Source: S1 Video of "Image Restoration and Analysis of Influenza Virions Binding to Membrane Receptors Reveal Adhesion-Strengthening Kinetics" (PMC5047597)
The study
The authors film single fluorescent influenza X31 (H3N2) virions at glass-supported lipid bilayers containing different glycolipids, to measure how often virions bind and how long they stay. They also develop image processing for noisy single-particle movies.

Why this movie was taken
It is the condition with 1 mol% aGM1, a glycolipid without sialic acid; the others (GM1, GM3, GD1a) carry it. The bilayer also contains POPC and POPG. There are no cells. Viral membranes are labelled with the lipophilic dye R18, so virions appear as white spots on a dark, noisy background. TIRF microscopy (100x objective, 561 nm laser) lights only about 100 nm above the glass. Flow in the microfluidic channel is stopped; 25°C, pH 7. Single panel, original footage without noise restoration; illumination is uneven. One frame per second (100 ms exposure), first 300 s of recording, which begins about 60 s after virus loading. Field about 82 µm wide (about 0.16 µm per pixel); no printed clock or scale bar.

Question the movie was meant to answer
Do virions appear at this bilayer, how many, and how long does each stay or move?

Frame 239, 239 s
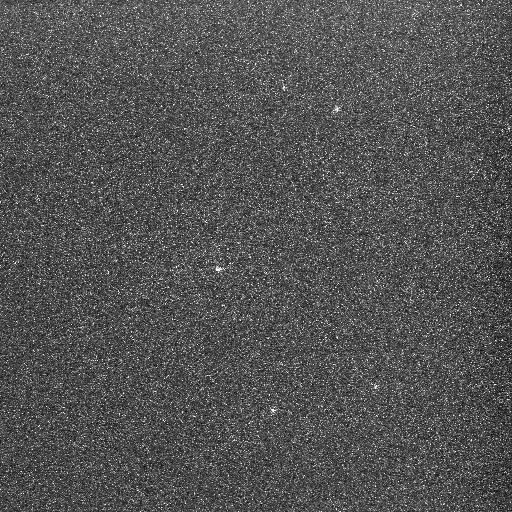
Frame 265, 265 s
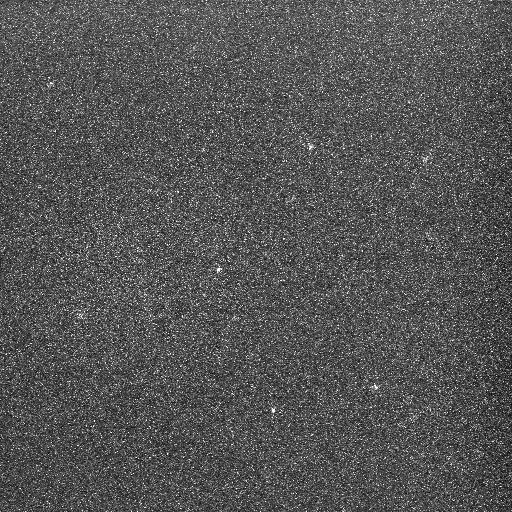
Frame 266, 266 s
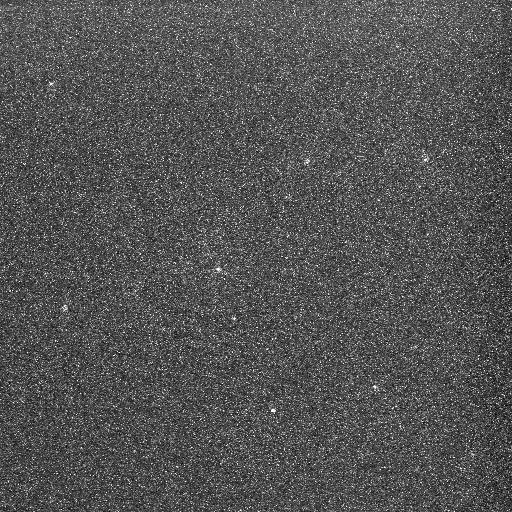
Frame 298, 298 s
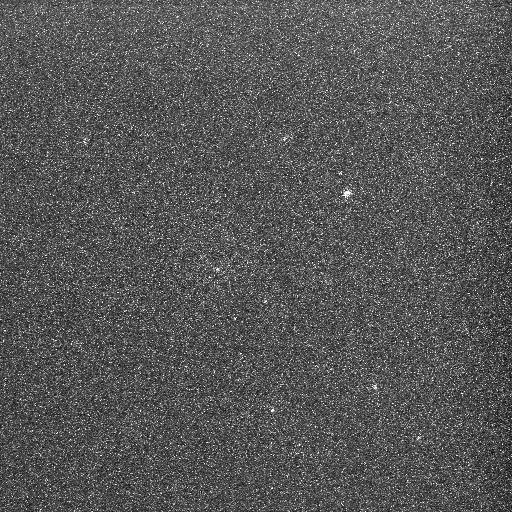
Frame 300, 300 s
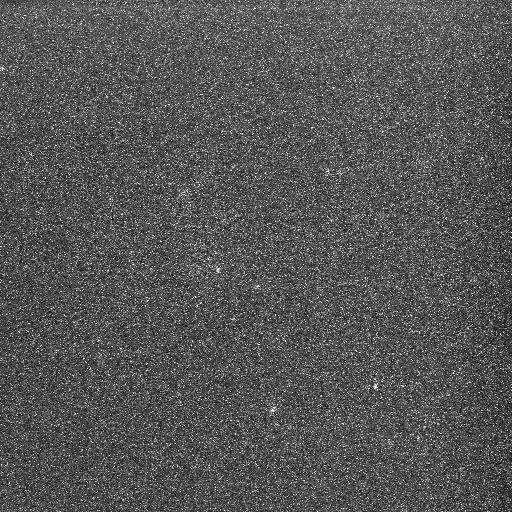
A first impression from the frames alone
A pinned virion loses its compact core but leaves a lasting halo, at neutral pH and without sialic acid. Seen: the virion is compact and fixed at 248-257 s and more diffuse by 265-266 s. Its core is lost by about 282 s, when only a weak diffuse patch remains. The notes report summed signal no lower than before. Every other lost virion in the movie vanished cleanly within about a second. Known: R18 moving into the bilayer (hemifusion) normally gives a brief dequenching flare and then disperses in seconds. Here there is no clear flare and the halo lingers, so neither ordinary fusion nor ordinary release fits. Inference: slow dye leak or partial lipid exchange through a restricted contact, a virion rattling on a loose tether at the edge of the TIRF field, or dye trapped in a bilayer patch of low mobility.

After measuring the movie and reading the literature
A stuck virus may slowly leak dye
One influenza particle stuck to a receptor-free membrane for about 30 seconds and then blurred into a faint glow that lasted about 20 seconds, which fits, but does not prove, slow spilling of its dye into the membrane.

What is missing comes first. No content dye, HA inhibitor, local FRAP or measure of quenching exists for this event, so its cause is inferred. The claim rests on one strong event.

The event is real. A virion lands at frame 247 where nothing was before, stays fixed for about 30 s, and turns into a diffuse patch still present at frame 300. Its width rises from 1.3 px to about 5.5 px (0.2 to 0.9 um), mostly between frames 272 and 281, while the core drains over several seconds. Three other pinned virions do not widen. Summed signal does not fall below its starting value. It seems to rise, but the compact core is clipped at the display limit, so I do not use the rise as evidence of a flare.

It may not be unique. Of nine tracks that ended in this movie, one is this event, one is a weak candidate and one was not a true loss. Three short landings also leave faint patches, and one of 19 tracked losses in the GM1 movie is a weak candidate. These were selected for broad signal, and two of six extra sites viewed in the main movie were only moving spots. None of seven GM3 losses viewed shows a clean halo.

For cause, a point source still feeding dye into a fluid bilayer fits frames 279-300 best (chi2 69-77 for 66 points), at diffusion constants near or somewhat below the authors' FRAP value of 0.40 um2/s. A fixed-size patch (105), a slow burst (96) and a burst at the FRAP speed (239 or more) fit worse. I give slow dye transfer, by restricted hemifusion or a leak at a defect, about 60%. Against it: one source start time at D=0.4 also fits badly (125); the dye budget needs several-fold dequenching; the width plateaus; the late centre wanders; and single-frame peaks (43.8) exceed the static-patch simulation (38.8±1.0). They are far below the one jitter simulation run (71), but faster rattling was not simulated. A tethered virion (17%) and a sluggish patch (15%) therefore remain.

The kind is known. Ivanovic et al. occasionally saw neutral-pH hemifusion by X31-HA virions. The source paper shows spontaneous X31 fusion on poor receptor-free aGM1 bilayers, identified by radial R18 release (Fig 2a). What is left is one slow time course on a bilayer judged good: a modest case, useful as a caution that a tracked departure could be dye release.

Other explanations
1. Virion rattling on a loose tether: about 17%. For: stable late width; wandering centre; mean single-frame peak 43.8 is well above the simulated static patch (38.8±1.0), so it has more frame-to-frame structure than that patch. That simulation used a smoothed template, which lowers its peak. Against: one jittering-spot simulation gave 71 and centre scatter 4.5, 4.2 px, versus observed 2.6, 3.1. Faster rattling that blurs within 100 ms was not simulated and is not excluded; gradual core loss fits it less well.
2. Dye in a low-mobility patch or stuck vesicle: about 15%. For: burst at D=0.04, chi2 96; width plateau. Against: continuous source fits better; FRAP shows mobile lipid overall but cannot exclude a micrometre-size island.
3. Out-of-focus particle or light cloud: about 6%. For: broad clouds cross the movie early. Against: the patch starts around the spot and lasts about 20 s.
4. Noise, focus or display artefact: about 1% for the patch itself. Clipping affects the intensity rise only.
5. Simple release: about 1%; it would not leave a patch.

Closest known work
Nearest: PMC3578201 (opened, Ivanovic 2013), 'we occasionally observe hemifusion at neutral pH even with X31-HA WT virions' (Video 9, pH 7.4, video not seen), R18 on planar bilayers, with denatured HA or unfused liposomes named as possible defects. Differs: GD1a receptor, hemifusion scored as a fluorescence spike.
PMC5047597 (opened, source): spontaneous fusion with radial R18 release on receptor-free aGM1 bilayers; differs in using deliberately poor bilayers and stills at 30 min.
PMC5067655 (opened): acid-triggered X31-HA hemifusion, radial R18 dequenching, SLB D=0.85 um2/s.
PMC3150058 (opened): acid-triggered expanding dye cloud.
PMC3974867, PMC3554583 (titles/abstracts only): restricted hemifusion in cells.
Left as new: only the slow, about 20 s time course of 1 event on a bilayer the authors judged high quality.

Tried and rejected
A first track search returned nothing; rerun on three sparse movies in a check. Ring-signal candidates viewed in GM3 and two in GM1 were moving or neighbouring spots. Halo-scan sites (361,394) and (273,171) were moving spots. Late Gaussian widths depend on the window (3.4-5.8 px) and were not used as proof of diffusion. 'Signal doubles, hence slow dequenching' was withdrawn because the bright core is clipped at 255. 'Every other lost virion vanished cleanly' is not supported as stated, given one weak tracked candidate and three short landings; (283,338) is itself shaky, with fitted volumes scattering from 350 to 2900.

